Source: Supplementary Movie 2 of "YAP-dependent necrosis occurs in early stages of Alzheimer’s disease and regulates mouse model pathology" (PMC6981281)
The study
The authors study when and how neurons die in Alzheimer's disease, using mouse models, human brain tissue and cultured human neurons. The neurons come from human iPS cells that are either normal or genome-edited to carry the APP KM670/671NL mutation on one or both copies, so the lines share the same genetic background.

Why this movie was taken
It is one of three matched movies (normal, heterozygous, homozygous). This one is listed as heterozygous mutant neurons, although the shared heading of the legend says homozygous. No drug or virus is mentioned for it. Red is ER-Tracker, a live dye for the endoplasmic reticulum (ER); the grey image appears to be transmitted light (not stated). Single panel. The methods describe time-lapse imaging at ×60, 37 °C and 5% CO2, with frames every 30 min for 48 h; whether this 29-frame clip keeps that interval is not stated. No clock or scale bar is given.

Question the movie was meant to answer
What happens to the ER and to the shape of these neurons over time, if anything, and how does it compare with normal neurons?

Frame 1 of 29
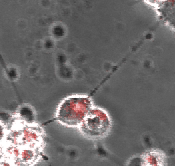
These are human iPS-cell-derived neurons, listed as carrying the Swedish APP mutation on one copy. In other work this mutation raises amyloid-β by making β-secretase cut APP more readily (PMC4070895). The ER makes and folds membrane proteins, including APP, and stores calcium; it runs from the nuclear envelope through the soma into the neurites. When folding, calcium or water balance fails, its cisternae can dilate, so ER-Tracker tests whether the compartment keeps its form while the cell keeps its shape.

At the start, the central neuron still has a compact soma with a smooth, continuous edge. It sends a short process to the neighbouring cell cluster and a long, thin one toward the large cell or cluster on the opposite side. The long process carries swellings, which could be ordinary varicosities or cargo, or early beading from stress. ER-Tracker fills one side of the soma and leaves the other weakly labelled, probably because the nucleus sits off-centre. The rounded cell pressed against it holds its ER in a crescent beside an unlabelled round interior, which may be a nucleus or a vacuole.

No ER ballooning is evident in the central neuron, but the culture is not free of swelling: a clear, ER-poor dome, about half as wide as the central soma, already bulges from the cluster, and another sits beside a separate ER-labelled cell. Each could be a membrane blister or a dilated compartment, and one frame cannot show whether they are stable.

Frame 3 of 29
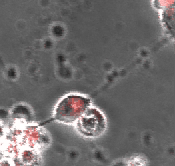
The central neuron appears to be losing tension in its long process while its soma and ER hold. At first that process ran straight and drew the soma edge into a corner. By the next frame it had bent and the corner had rounded into a dome, and now the process is fainter, with distinct round swellings gathered midway. The large cell at its far end shifted too, so slackening may come from that partner moving or from lost adhesion. Cytoskeletal breakdown could also bead the process, although fading may partly be lift out of focus. The short process to the cluster stays taut and attached.

ER-Tracker remains on one side of the soma without a ballooning compartment, so any neurite change here precedes obvious ER swelling. The adjoining cell's ER crescent has dimmed over both steps, while its unlabelled interior persists; dye loss, ER depletion or a focus change could explain this.

One cluster cell, by contrast, is swelling now: its clear, ER-poor dome has widened by about a third since frame 1. Steady fluid entry behind a detached membrane or into a dilated compartment would do this. A second, rounded protrusion has appeared at the cluster edge facing the central neuron, either a bleb or a shifting cell.

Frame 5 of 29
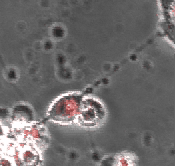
The central neuron is being drawn toward the cell cluster, probably by tension in its short process, which shortens as the soma tapers into it. Its other process still reaches the large cell and straightens again before looking more beaded, so the slackening I described was temporary, not a steady loss of tension. Its swellings shift somaward by about as much as the soma moves, while nearby round bodies stay put; some of those I counted as swellings were therefore probably debris. The process may be sliding with the soma or carrying cargo inward, and one swelling now sits at its base. Early degeneration remains possible.

ER-Tracker labels both sides of a darker region, probably the nucleus, and no compartment expands: the soma reshapes without visible ER ballooning.

The adjoining cell has swung alongside. Its inner round boundary has become irregular, and patchy ER label now overlies it, making a simple, clear vacuole less likely, though overlap or refocusing could contribute.

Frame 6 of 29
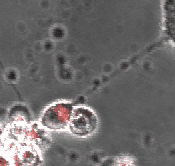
The central neuron has been pulled against the cell cluster: its short process is no longer distinct, and soma and cluster now meet over a broad contact. The adjoining cell travels with it by a similar distance, so the two are probably adhering firmly.

The long process stays attached at both ends and lengthens as the large cell moves the other way. Its swellings keep roughly their spacing from the soma, so most of the added length lies near the large cell. That segment may be stretching, or the large cell may be feeding it out. The process now looks more continuous, which favours traction over fragmentation and weakens the case for inward cargo transport.

ER-Tracker is again confined mainly to the side facing the adjoining cell; the cluster-facing region is largely unlabelled, probably the nucleus. Soma rotation or refocusing could explain this, and no expanding ER compartment is evident. The adjoining cell is rounder, with only sparse ER label and its inner structure still present.

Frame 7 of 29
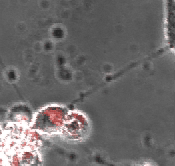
The central neuron settles further onto the cluster, and the adjoining cell follows, flattening their shared boundary, so cohesion among these cells still seems to dominate. The long process remains continuous, but its swellings now move somaward farther than the soma does. The two main ones past the base keep nearly the same spacing from each other, while the segment toward the large cell lengthens. This revises my reading that they simply keep their distance from the soma: a stretch of process is probably being reeled in while the distal part stretches or is fed out by the large cell. Separately transported cargo would be less likely to stay in step.

ER-Tracker covers more of the central soma and reappears as a crescent in the adjoining cell, arguing against lasting ER depletion there. Because both cells brighten together, refocusing or rotation could explain the broader label. The central neuron's probable nuclear region persists, and no discrete ER balloon deforms its outline.

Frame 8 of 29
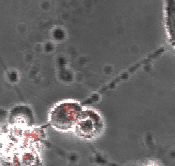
The central neuron has been drawn back off the cluster toward the large cell, so its broad contact was reversible and cohesion there is not as dominant as I suggested. Soma and adjoining cell move together by nearly half a soma width while nearby debris barely shifts. A short, taut strand reappears on the cluster side, drawing the soma edge into a point: either the original process never detached, or adhesion pulled out a new tether.

The long process shortens, and looks thicker and more beaded. Its main swellings appear to travel outward with the soma, so most of the shortening lies near the large cell. That distal segment had lengthened earlier and is probably contracting through actomyosin or recoiling elastically. Beading can accompany such shortening, but early degeneration could look similar.

ER-Tracker narrows to a band beside the adjoining cell and dims in both cells, again favouring rotation or refocusing over ER loss. The central soma stays rounded and smooth-edged, with no discrete ER balloon.

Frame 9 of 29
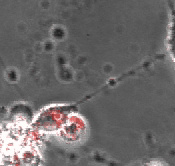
The central neuron has been pulled back to the cluster, and its soma now stretches between two attachments instead of staying rounded. The short strand has disappeared into a tapered contact with the cluster, while the opposite side draws out into a wedge at the base of the long process. Opposing traction, probably from actomyosin and adhesion, best explains this shape; the adjoining cell again travels along.

The long process is thinner but continuous, with fewer, more widely spaced swellings. Thinning under tension could spread the thickened material, making the earlier beading at least partly reversible. The large cell's edge has shifted, swinging the process across a round body beside it, so one apparent swelling is probably debris.

ER-Tracker brightens in both cells, including the adjoining cell's crescent, again arguing against ER loss there. In the central soma it concentrates in a compact, round patch with a paler rim. This could be gathered ER, early focal dilation or overlap at the cell boundary; it does not bulge the outline, so its persistence matters.

The cluster cell's clear dome is now about 1.8 times its starting width, almost as wide as the central soma, and still nearly free of ER-Tracker. Clear ballooning is therefore already established in one cell here while the central neuron keeps its form.

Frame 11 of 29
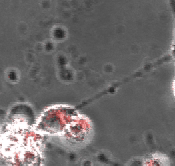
The central neuron keeps adjusting to pull from both ends without losing its process or its ER organisation. Its soma first rounds up as the wedge at the base of the long process retracts, then stretches into a low dome, still joined to the cluster. Shifting cortical tension and adhesion probably drive this. The large cell's edge withdraws further, yet the process stays attached and straight, so it must lengthen or be fed out from that side.

Fine, closely spaced beads appear along the process, then give way to a smoother strand with a few larger swellings. Such quick reversal fits passing tension or cargo better than fragmentation, though softer focus may hide small beads.

ER-Tracker's compact round patch spreads into a band between the probable nucleus and the adjoining cell. Because the patch did not persist, early focal dilation now looks less likely than gathered or overlapping ER. The adjoining cell keeps its ER crescent, and neither soma shows a ballooning compartment.

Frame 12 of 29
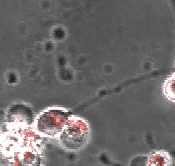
The long process is being re-aimed from its far end, probably because the cells it is anchored to have rearranged. A rounded, ER-labelled body now bulges out where the large cell's edge was. This suggests a cluster or a cell with a rounded part rather than one flat cell. The process swings toward it, still continuous but gently bent. As it swings, one round body stays behind, so that apparent swelling at frame 11 was debris. The nearest true swelling shifts somaward farther than the soma moves, again fitting sliding or inward transport, though the process is faint near its base.

The central soma rounds up against the cluster, as expected if pull along the process eases. ER-Tracker remains gathered toward the adjoining cell without a ballooning compartment.

The adjoining cell now shows a sharp, round outline, with ER capping one side and a broad, granular, weakly labelled region opposite. Its overall size is similar, so refocusing or rotation is likelier than sudden swelling; a nucleus or enlarging vacuole both remain possible.

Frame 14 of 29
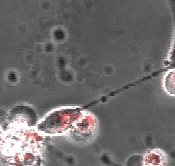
The central neuron is back under tension between its two anchors: its soma stretches from a rounded form into a spindle roughly 40% longer. The cluster contact barely moves and narrows to a point, while the opposite end advances toward the large cell, carrying the adjoining cell with it. The long process swings, then straightens into a thin, taut strand with small beads. This supports the idea that slack let the soma round up, and it argues against a severed process. At its far end, the large cell's edge flares toward the attachment, as expected if both partners pull on the process, probably through actomyosin. The beads rearrange too much to follow individually, so transport cannot be judged.

ER-Tracker elongates with the soma toward the process base, leaving the probable nuclear region on the cluster side. The ER therefore seems to deform with the cell, without ballooning. The adjoining cell keeps its ER cap and similar size while its granular region blurs, so a steadily enlarging vacuole looks less likely, though overlap and focus limit this.

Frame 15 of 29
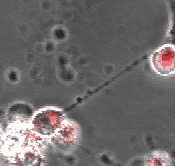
The central neuron has recoiled onto the cluster and rounded up within one frame, so the spindle was a reversible response to tension. Its long process moves back with it at nearly the same length, and its main swellings keep roughly their spacing from the base. The process therefore seems to slide as one unit rather than being reeled in or stretched; these swellings look like fixed varicosities, although the nearest one is now rounder.

At the far end, the flared edge withdraws while the rounded, ER-labelled body moves inward to meet the process tip. The anchor has probably let go of the flare and passed to this cell, or the cell was pulled along; the halo at its edge hides whether the tip is still attached. The process stays straight, so some tension probably remains.

ER-Tracker now rims the probable nucleus, with a compact patch toward the process base, consistent with ER regathering as the soma rounds. The far cell holds a dense central patch that needs watching, but no compartment balloons in the central soma or adjoining cell.

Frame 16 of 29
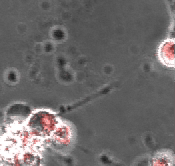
The central neuron's long process thins sharply along its far part but has probably not been severed. The thick shaft now ends behind a swelling, about a third short of the earlier length, yet a faint strand continues from there and bends toward the rounded, ER-labelled cell. That cell has backed away a little, so the distal stretch is probably being drawn out, while membrane and cytoplasm gather in the proximal shaft. Release and recoil would leave a free end instead, and fragmentation would leave a row of pieces; neither is seen. Part of the fading could be lift out of focus, and the strand is too faint to show whether its tip still adheres.

Two swellings now sit close to the process base, so material is moving or being drawn somaward. The soma sinks into a dome on the cluster. ER-Tracker fills more of its process side beside the probable nucleus, and in the adjoining cell it outlines a weakly labelled centre. Neither shows clear ballooning, so the process changes before any obvious ER swelling.

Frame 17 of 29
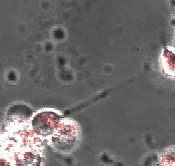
The central neuron keeps its distal process: a faint, thin strand runs straight on beyond the main swelling, carries a small bead, and fades out before the far cell. The bend of the previous frame has gone, so some tension probably remains along it. Whether the tip is still anchored is unclear, because it becomes too thin or too far out of focus to follow. The thicker proximal shaft holds its shape, and the two swellings near its base are now one, either merged or overlapping as the soma shifts outward.

The far cell has moved back toward the process and elongated, which would ease any pull it exerts. ER-Tracker spreads across more of the central soma without ballooning. The adjoining cell rounds up, with its ER cap again opposite a broad, weakly labelled granular region, as at frame 12. That recurrence favours rotation or refocusing, but its apparent enlargement keeps a vacuole possible.

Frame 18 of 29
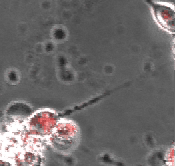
The central neuron's long process no longer depends visibly on the rounded far cell. That ER-labelled cell has left the spot by the process tip, and only the edge of a cell shows there at the border of view, yet the process stays straight and its distal bead shifts only slightly somaward. The substrate, a stable swelling or an attachment out of view could be holding it, so my earlier idea that the anchor passed to the rounded cell is neither confirmed nor excluded. An ER-labelled spindle with its own process now lies farther off; it may be the same cell migrating away, or a neighbour moving in while the first slipped out of view.

The thick mid-shaft swelling has evened out into a slimmer, continuous, beaded shaft, so material has probably redistributed along it, again unlike fragmentation. The soma edges back toward the cluster, exposing a thin neck at the process base.

ER-Tracker brightens in both the central soma and the adjoining cell, so focus may contribute. The adjoining cell has not enlarged further, which weakens the case for a growing vacuole, and no ER balloon appears.

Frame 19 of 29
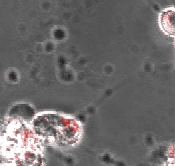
The central neuron has changed more abruptly than at any earlier step, and it may be starting to degenerate. Its soma, strongly labelled a frame ago, is now largely empty of ER-Tracker and coarsely granular, and its smooth upper edge runs on over the adjoining cell. Label remains in a patch on the process side, where the adjoining cell's ER lay, and in the cluster, so a general loss of dye is unlikely. Either the central ER has dispersed or diluted, perhaps in a swelling compartment, or it has shifted toward the process as the soma stretched over its neighbour. The blurred boundary between the two cells leaves both possible.

The long process has collapsed from a continuous shaft to three round beads joined by a barely visible strand. Cytoskeletal breakdown and membrane pearling would do this, although earlier beading reversed, so recovery must be ruled out. The far spindle has rounded up but keeps a process, which fits movement or a change in tension at least as well as detachment or stress.

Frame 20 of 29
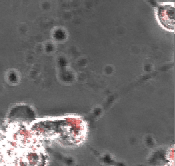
The central neuron's long process is continuous again, so frame 19's apparent collapse was transient pearling or loss of focus, and my suggestion of early degeneration looks weaker. A gently curved strand now runs past the former beads and out of view. A thin distal strand may have refilled or come back into focus; alternatively, a neighbour's neurite may have grown in to meet it, because the farthest segment is thicker than the middle.

The soma lengthens toward the process and flattens, its upper edge stretched almost straight from the cluster, as renewed traction would do. Its coarsely granular, ER-poor region becomes shallower instead of ballooning, arguing against a steadily swelling compartment. ER-Tracker stays packed in the process-facing corner, with a small patch near the cluster. This fits ER displaced during stretching, but the merged outline still hides which cell owns the main patch, and the central ER has not clearly recovered.

The far rounded cell still carries its process, again making movement likelier than stress.

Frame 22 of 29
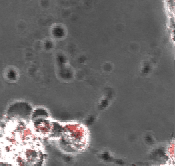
The central neuron has probably begun to bleb or balloon. Its ER first regathers beside the cluster as a compact ring around a paler centre; one frame later a smooth, round dome, almost free of ER-Tracker, rises directly above it. A plasma-membrane bleb would look like this, with cytoplasm pushed out where the membrane leaves the actin cortex. A dilated ER compartment is as plausible: in kidney cells, ER-derived vacuoles carried ER-Tracker on their membrane around an empty-looking interior (PMC8383073), and excitotoxic bleb damage in cortical neurons does not produce clear balloons (PMC3758302). The rim here shows too little label to decide. The dome could also belong to a cluster cell, which carries a similar one beside it.

The regathered ER suggests that the larger patch belongs to the adjoining cell, so the dispersal I proposed at frame 19 now looks less likely than displacement. A narrow, ER-poor bridge separates the two.

The long process thickens and reaches the far cell, then breaks up in a single step, as that cell shifts. Beads remain near the soma and a dark remnant lies where the process had crossed a piece of debris, with no strand detectable between them. Pieces on both sides of the gap favour breakage over a simple release at the tip, although earlier losses reversed.

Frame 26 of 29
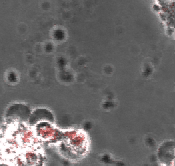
The central neuron is probably ballooning: the clear dome over its packed ER keeps expanding, quickly at first and then more slowly, until it is about half again as wide. The similar dome next to it on the cluster hardly changes, so a focus shift is an unlikely cause. Ordinary blebs retract within one or two minutes in other cells (PMC4632591), so if frames are 30 min apart, this one reflects lasting fluid entry, either behind membrane detached from cortex or into a dilated compartment. ER-Tracker stays in a compact mass beneath and does not visibly enter the dome. That cannot separate the two, because a dilated ER lumen would also look clear; a distinctly labelled rim would favour ER, and none is evident. Overlap still leaves the owner uncertain. The neuron has not visibly burst.

The long process now shows isolated beads that round up and turn in place, with no strand returning, which makes fragmentation likelier than in earlier, reversible beading.

The adjoining cell keeps its ER patch and size. Beside the separate ER-labelled cell at the edge of view, a clear dome becomes sharply outlined, either similar swelling or movement into focus.

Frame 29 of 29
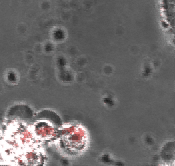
The central neuron's balloon has stopped enlarging and is spreading sideways. Its width and height change little, but the clear dome slides toward the adjoining cell, becoming a lopsided crescent over the bridge between them, while the packed ER beneath hardly moves. A small gap opens between it and the neighbouring dome, so the two are probably separate. Sliding over a nearly fixed soma suggests a fluid-filled membrane blister whose attachment to the cortex is shifting. ER-Tracker stays below a distinct inner boundary, where the ER mass is itself capped by a small, dark, ER-poor pocket, perhaps the nucleus or a vacuole. A dilated ER compartment with an unlabelled lumen, or a dome owned by a cluster cell, remains possible. No rupture is visible.

The adjoining cell rounds up and keeps its ER patch. The bead nearest it disappears, either taken up, covered by the cell or drifting off. Of the process, only isolated bodies remain: one pair contracts into a single compact body and no strand returns, making lasting fragmentation likelier.

The movie therefore ends with ballooning but no proven ER swelling or cell death.

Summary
In these neurons, adhesion and cytoskeletal tension set soma shape, while the ER occupies the cytoplasm beside the probable nucleus and deforms with the cell. No clock is shown; times in brackets hold only if frames are 30 min apart. Clear ballooning starts early, but in another cell: an ER-poor dome on the cluster, present at frame 1, widens about 1.8-fold by frame 9 (4 h) and then persists to the end. From frames 1 to 18 (0–8.5 h), the central neuron was pulled between that cluster and its long process. Its soma stretched and rounded repeatedly, most clearly as a spindle at frame 14, and process beading reversed. ER-Tracker shifted within the soma without obvious ER ballooning. At frame 19 (9 h), the soma became granular and ER-poor and its process beaded; the process returned by frame 20. At frame 22 (10.5 h), a clear dome rose above regathered ER while the process broke into separate pieces. The dome widened about 1.5-fold until about frame 26 (12.5 h), then spread sideways by frame 29 (14 h). Lasting fluid entry, behind detached membrane or into a dilated compartment, probably produced it. The adjoining cell kept its ER patch, and neither cell visibly burst.

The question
The movie answers this partly. The soma changed shape reversibly until about frame 18, and a lasting balloon appeared at frames 22–29, probably on the central neuron. The ER repeatedly redistributed and finally packed beneath the balloon. ER-Tracker did not visibly fill the dome, but that does not exclude ER swelling: ER-derived vacuoles elsewhere carried the dye on their membrane (PMC8383073), and weak label may be lost in the display. Work from the same research line reports that ER expansion ends in rupture of APP-mutant neurons (PMC8251586); rupture is not seen here. Overlap with the cluster leaves the dome's owner uncertain. Process fragmentation is likely by frames 22–29, but death is not proven. In the matched normal movie the followed neuron keeps its ER-rich soma and thick process without a dome. In the homozygous movie a rounded neuron grows a similar, mostly ER-poor dome by about frame 10 and keeps it. One field per line fits a mutation effect but cannot establish it, and the conflicting genotype heading needs resolving.

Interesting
First, clear domes accompany other cells too: the cluster dome lasts the whole movie, and another sits beside a separate ER-labelled cell from frame 1. A further heterozygous movie (Supplementary Movie 8) shows one as well. Neurons may carry such balloons for hours without bursting. I am fairly sure they are long-lived, but unsure of their origin. A luminal ER protein, a membrane marker and a cytosolic dye, imaged in 3D, would separate ER from cytoplasm.

Second, process beading preceded the central dome (frame 19, then 22), and the process broke up as the dome appeared. Early cytoskeletal or calcium failure could link them, but earlier beading reversed, so confidence is low. Calcium and microtubule reporters with faster imaging could establish the order.

Third, cells in one field balloon at different times: a cluster cell from the start, the central neuron late, and the adjoining cell not clearly at all. Vulnerability may differ between cells, or overlap may mislead; confidence is low. Sparse labelling, cell-type markers and a membrane-permeability dye, tracked across many cells in all three genotypes, would test this.

